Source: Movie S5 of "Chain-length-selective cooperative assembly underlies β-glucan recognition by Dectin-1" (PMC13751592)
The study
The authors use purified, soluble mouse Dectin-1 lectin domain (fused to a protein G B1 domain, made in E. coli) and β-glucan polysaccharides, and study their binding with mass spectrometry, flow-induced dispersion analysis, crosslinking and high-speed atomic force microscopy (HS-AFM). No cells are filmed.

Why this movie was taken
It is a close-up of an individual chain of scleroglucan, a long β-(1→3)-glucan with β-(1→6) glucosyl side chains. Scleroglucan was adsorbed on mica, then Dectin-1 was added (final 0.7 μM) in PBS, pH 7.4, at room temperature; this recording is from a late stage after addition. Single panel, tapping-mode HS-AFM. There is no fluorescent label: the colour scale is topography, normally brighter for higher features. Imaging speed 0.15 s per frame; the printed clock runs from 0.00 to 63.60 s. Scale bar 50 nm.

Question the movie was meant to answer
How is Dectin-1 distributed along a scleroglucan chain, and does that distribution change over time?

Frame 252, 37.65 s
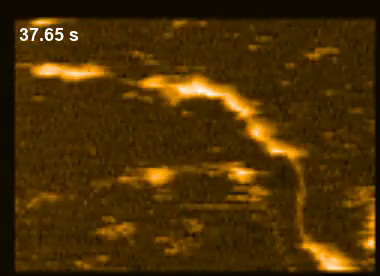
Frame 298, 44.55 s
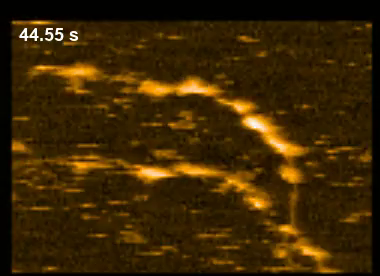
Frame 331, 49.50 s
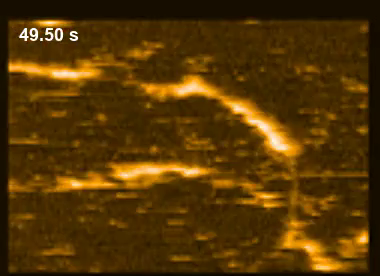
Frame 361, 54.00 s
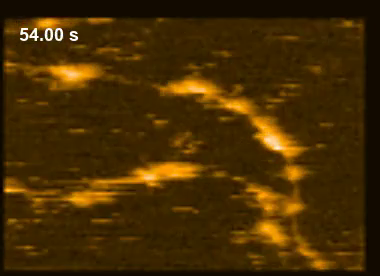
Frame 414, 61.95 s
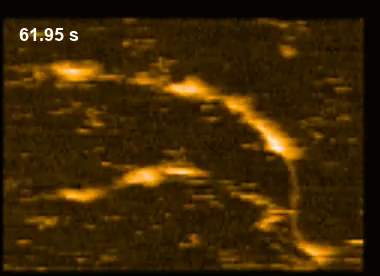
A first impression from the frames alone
A lectin group seems to grow along the second glucan, then partly withdraws and persists. Seen: at 39.90 s the second glucan is a thin smooth arc beside one modest patch. The patch is longer by 41.70 s, thick material covers most of the middle at 44.55-45.30 s and 49.05 s, and a tall group remains at 56.25-59.85 s with a thin link exposed again on its lower side. Inference: this is the best candidate in the movie for a group forming next to an existing patch within about 5 s and then surviving for many seconds, unlike the isolated patches on the main thread. A coated stretch sliding into view along this mobile chain, or the chain slowing so that it images better, could mimic growth.

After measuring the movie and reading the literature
Lectin group builds on a bare sugar chain
In one event on one sugar chain, a stretch that looked bare for about eight seconds becomes thickly covered, most likely by an immune lectin, within about two seconds and stays covered for at least 22 seconds, without the neighbouring covered patch sliding in.

The film shows scleroglucan threads on mica with Dectin-1 in solution; high relief is taken as bound lectin, though nothing is labelled. The first reader saw a group grow in the middle of the second, mobile thread and worried that coated chain had slid in or that a slower chain simply imaged better. What follows rests on one lasting event on one chain. Whether the neighbouring patch caused it is untested.

The observation holds. The segment right of the existing patch reads 0.25-0.30 for about eight seconds, like bare main thread (0.29) and above empty mica (0.09). It then rises to 0.81-1.01, near coated thread (1.08). The change point is 41.25 s. Three single-frame visits come first; later the segment is on for at least 22 s, to the end of the film. The result does not depend on the threshold. The thin arc was resolved in 21 of 50 earlier frames.

The test proposed by the reader was run. Coated length grows from 22-29 to 62-72 pixels, while the traced contour stays at 218-226 and the neighbouring patch moves about 4. The distance to the right-hand patch shows no trend, but it is known only to about 10 pixels, and that patch loses some relief, so a small contribution from sliding remains possible. Relief in the middle roughly doubles, with a dip at frames 287-296. Slowing alone fails, because a still bare thread reads only 0.29.

Partial withdrawal is also seen: a right fringe is present at frames 297-331 and a left segment mainly at 322-350, while the core stays.

The reading that a neighbour helps is plausible but not shown. The lasting gain began as a separate peak about 20 nm away; the two transient gains adjoined existing coat. Separate spots elsewhere on scleroglucan can also last: 3 of 11 episodes on the main thread here, and 7 of 18 in Movie S4, reach 3 s, with maxima of 9 and 11 s. Most are shorter, which fits the authors' view. No long group was built beside a patch in the S4 clip.

The paper reports accumulation and clustering on scleroglucan and infers local recruitment; its dwell times are for laminarin. Fig. 9 itself could not be opened. Cofilin on actin is the nearest opened precedent for cluster growth into a bare zone, with hundreds of events. This is a clean single example of a known process. Dwell times by distance from the nearest patch, over many chains, would decide the cause.

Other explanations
1. Coated chain sliding into view (about 8%). For: the chain re-laid itself at frames 210-222; A, B and D drift left by about 6-12 px after frame 313. Against: a slide of 22-45 px would be needed, but A moved about 4 px, the distance from A to the right-hand patch did not fall outside its earlier range, contour is unchanged, net material rises, and no diagonal band is seen.
2. Chain slowing so that it images better (about 5%). For: vertical scatter of B falls from 4-8 px to about 1.5-4 px. Against: a stationary bare thread reads 0.29, and the smooth thin arc was resolved in 21 of 50 earlier frames.
3. A second glucan strand lying down (about 5%). For: a looped strand is seen by the main thread at frames 210-218. Against: B reaches about three times one thread; no strand is seen arriving.
4. Display scaling or splice (about 2%). Against: main thread is an internal reference, no duplicate frames, empty area flat.
5. Independent binding at favoured sites with no neighbour effect: compatible with the growth and not excluded. Spots on the main thread recur at two positions, 4 episodes each; the lower position may be where the second chain touches.

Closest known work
PMC13751592 (source, opened): same movie and same general conclusion, clustering and accumulation of Dectin-1 on scleroglucan. Differs: population statistics, no traced growth event in the text read.
PMC4337605 (cofilin on actin, HS-AFM; opened, passages): individual clusters followed in real time growing into the neighbouring bare zone, with 37, 46 and 188 growth events in three conditions. Same kind of event; different protein and polymer, and enough events to show direction.
PMC10599439 (cooperative binding to linear lattices; opened, passages): theory of isolated versus contiguous binding that would cover such growth.
PMC7496922 (HS-AFM tip effects; abstract only): imaging can disrupt weak binding.
Left as new: one traced gain-and-partial-loss event for Dectin-1 on scleroglucan.

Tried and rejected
Right-hand fiducial and right and total boxes in checks included part of the main thread; replaced by clean windows in a check. Sliding as the main cause: not supported. Better imaging of a slowed chain: bare stationary thread too low. Smooth contiguous front from A: B appears as a separate peak near x=190 and the dip at x=166 fills later (0.30, 0.63, 0.59, 0.69, 0.79). Neighbour stabilisation from persistence: not secure. General long residence of separate spots: not upheld, since 8 of 11 (S5) and 11 of 18 (S4) episodes are under 3 s, and in S5 frames 1-205 most visits on the bare main thread are brief. S4 was traced without drift correction (registration returned zero shift) and tracks may be split, so its durations are rough.

